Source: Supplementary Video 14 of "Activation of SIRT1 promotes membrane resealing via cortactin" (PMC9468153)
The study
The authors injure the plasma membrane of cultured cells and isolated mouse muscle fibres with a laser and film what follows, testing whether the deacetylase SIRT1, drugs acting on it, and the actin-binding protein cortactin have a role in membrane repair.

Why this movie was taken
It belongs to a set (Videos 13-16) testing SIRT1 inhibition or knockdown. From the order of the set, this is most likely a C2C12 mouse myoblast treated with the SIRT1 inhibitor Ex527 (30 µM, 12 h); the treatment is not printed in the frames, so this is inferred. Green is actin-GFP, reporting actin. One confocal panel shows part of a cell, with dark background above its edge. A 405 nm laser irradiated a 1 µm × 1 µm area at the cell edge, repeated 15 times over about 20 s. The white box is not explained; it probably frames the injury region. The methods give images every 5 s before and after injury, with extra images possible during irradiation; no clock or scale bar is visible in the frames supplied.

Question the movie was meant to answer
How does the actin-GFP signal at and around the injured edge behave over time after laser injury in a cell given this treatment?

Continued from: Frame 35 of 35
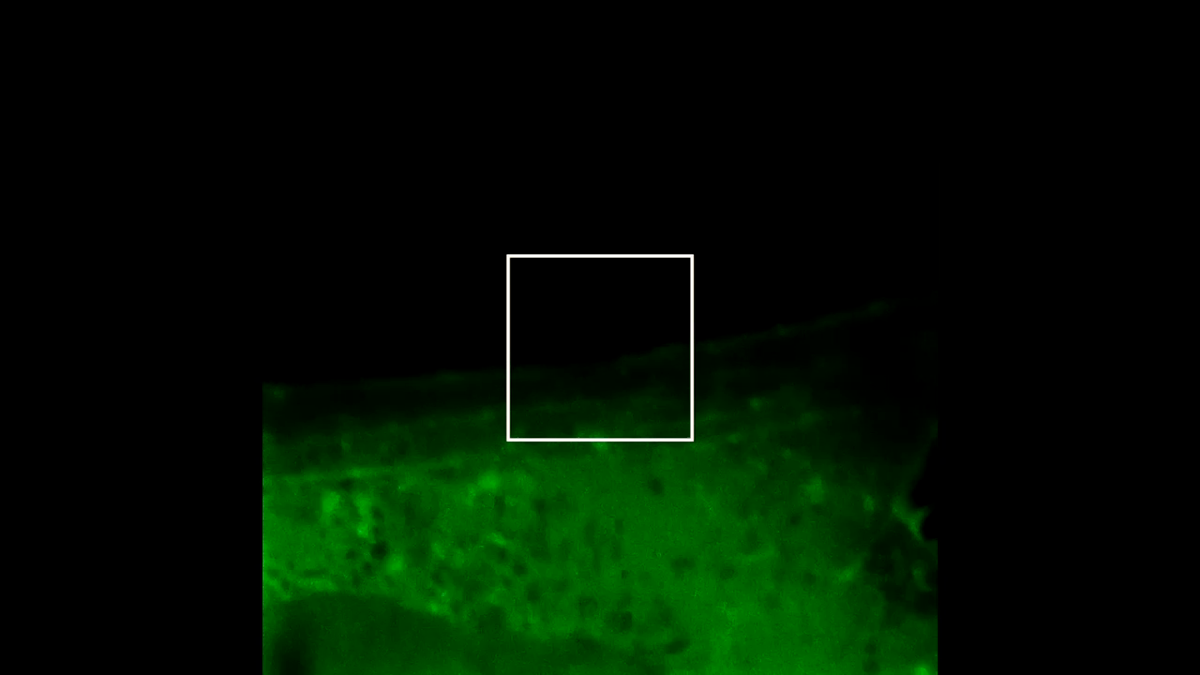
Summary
The myoblast keeps actin as diffusible monomer and as filaments bundled into an edge band and inner cables, with small patches assembling and dissolving around organelles. The frames show no clock; at the stated 5 s interval, 35 frames would span just under 3 minutes, but extra images during irradiation make this approximate.

In frames 1-2 the edge band is unbroken, though already dimming. By frame 3 the laser has removed about nine tenths of its signal over a short stretch and dimmed the cytoplasm and inner cable beneath. The cut ends stay aligned without obvious recoil, so adhesions and crosslinks probably hold them. The gap then holds only dim haze, probably mostly unbleached monomer. Just beneath it, a faint tuft regains its pre-injury level by about frame 8, stays brighter than the same layer elsewhere until about frame 20, then fades into it.

The deeper cytoplasm stays active. A round body, partly coated with actin before the injury, is cupped by frame 15 and ringed from about frame 17 to frame 25; its ring opens and collapses by frame 30. Other clusters form by frame 35.

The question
After injury, actin-GFP drops sharply at the edge and never builds above its earlier level: no cap, thickened rim or bridging bundle forms. The only local response is a modest, temporary recovery beneath the gap (frames 4-20), which could be small-scale assembly, inflow or a fold. The patch beneath the inner cable predates the injury and stays near its original site.

The movie answers the descriptive question fairly clearly for this cell and focal plane, but only partly for the treatment's effect. None of the three other movies in the set forms a large cap either. In Videos 13 and 15, which from their order may be the controls, a thin actin line reappears across the gap late on; here none does. That fits impaired rebuilding under SIRT1 inhibition, but the treatments are inferred, each condition is one cell, and this margin drifts toward invisibility. Earlier work found that SIRT1 inhibitors increase dye entry into wounded C2C12 cells [PMC6594621]; this movie does not report resealing.

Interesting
First, actin closes around one internal body and later disassembles (frames 15-30). This could be a macropinosome or endosome coat, showing that the cell can still organise actin locally. I am confident of the ring, but not of its identity; because the body and a partial coat are present before the laser, it did not form in response to the wound. Dextran uptake, Rab5 and Arp2/3 markers with z-stacks, plus a mock-irradiated cell, would test it.

Second, the edge band loses about nine tenths of its signal far from the wound, while the deep cytoplasm loses under a fifth, and the fading starts before injury. Basal streaks vanish early and the nuclear profile grows, so upward focus drift is probably a main cause; bleaching of slowly exchanging filaments or real disassembly may add to it. I am sure of the fading, fairly confident of the drift. Z-stacks, a membrane marker and unirradiated neighbours would help.

Third, the stubs barely recoil (frames 3-15). The bundle may be only bleached, firmly anchored or under little tension. Confidence is moderate. A non-GFP actin label, or phalloidin after fixation, would distinguish bleaching from cutting, while membrane-impermeant dye entry would test whether the membrane opened.

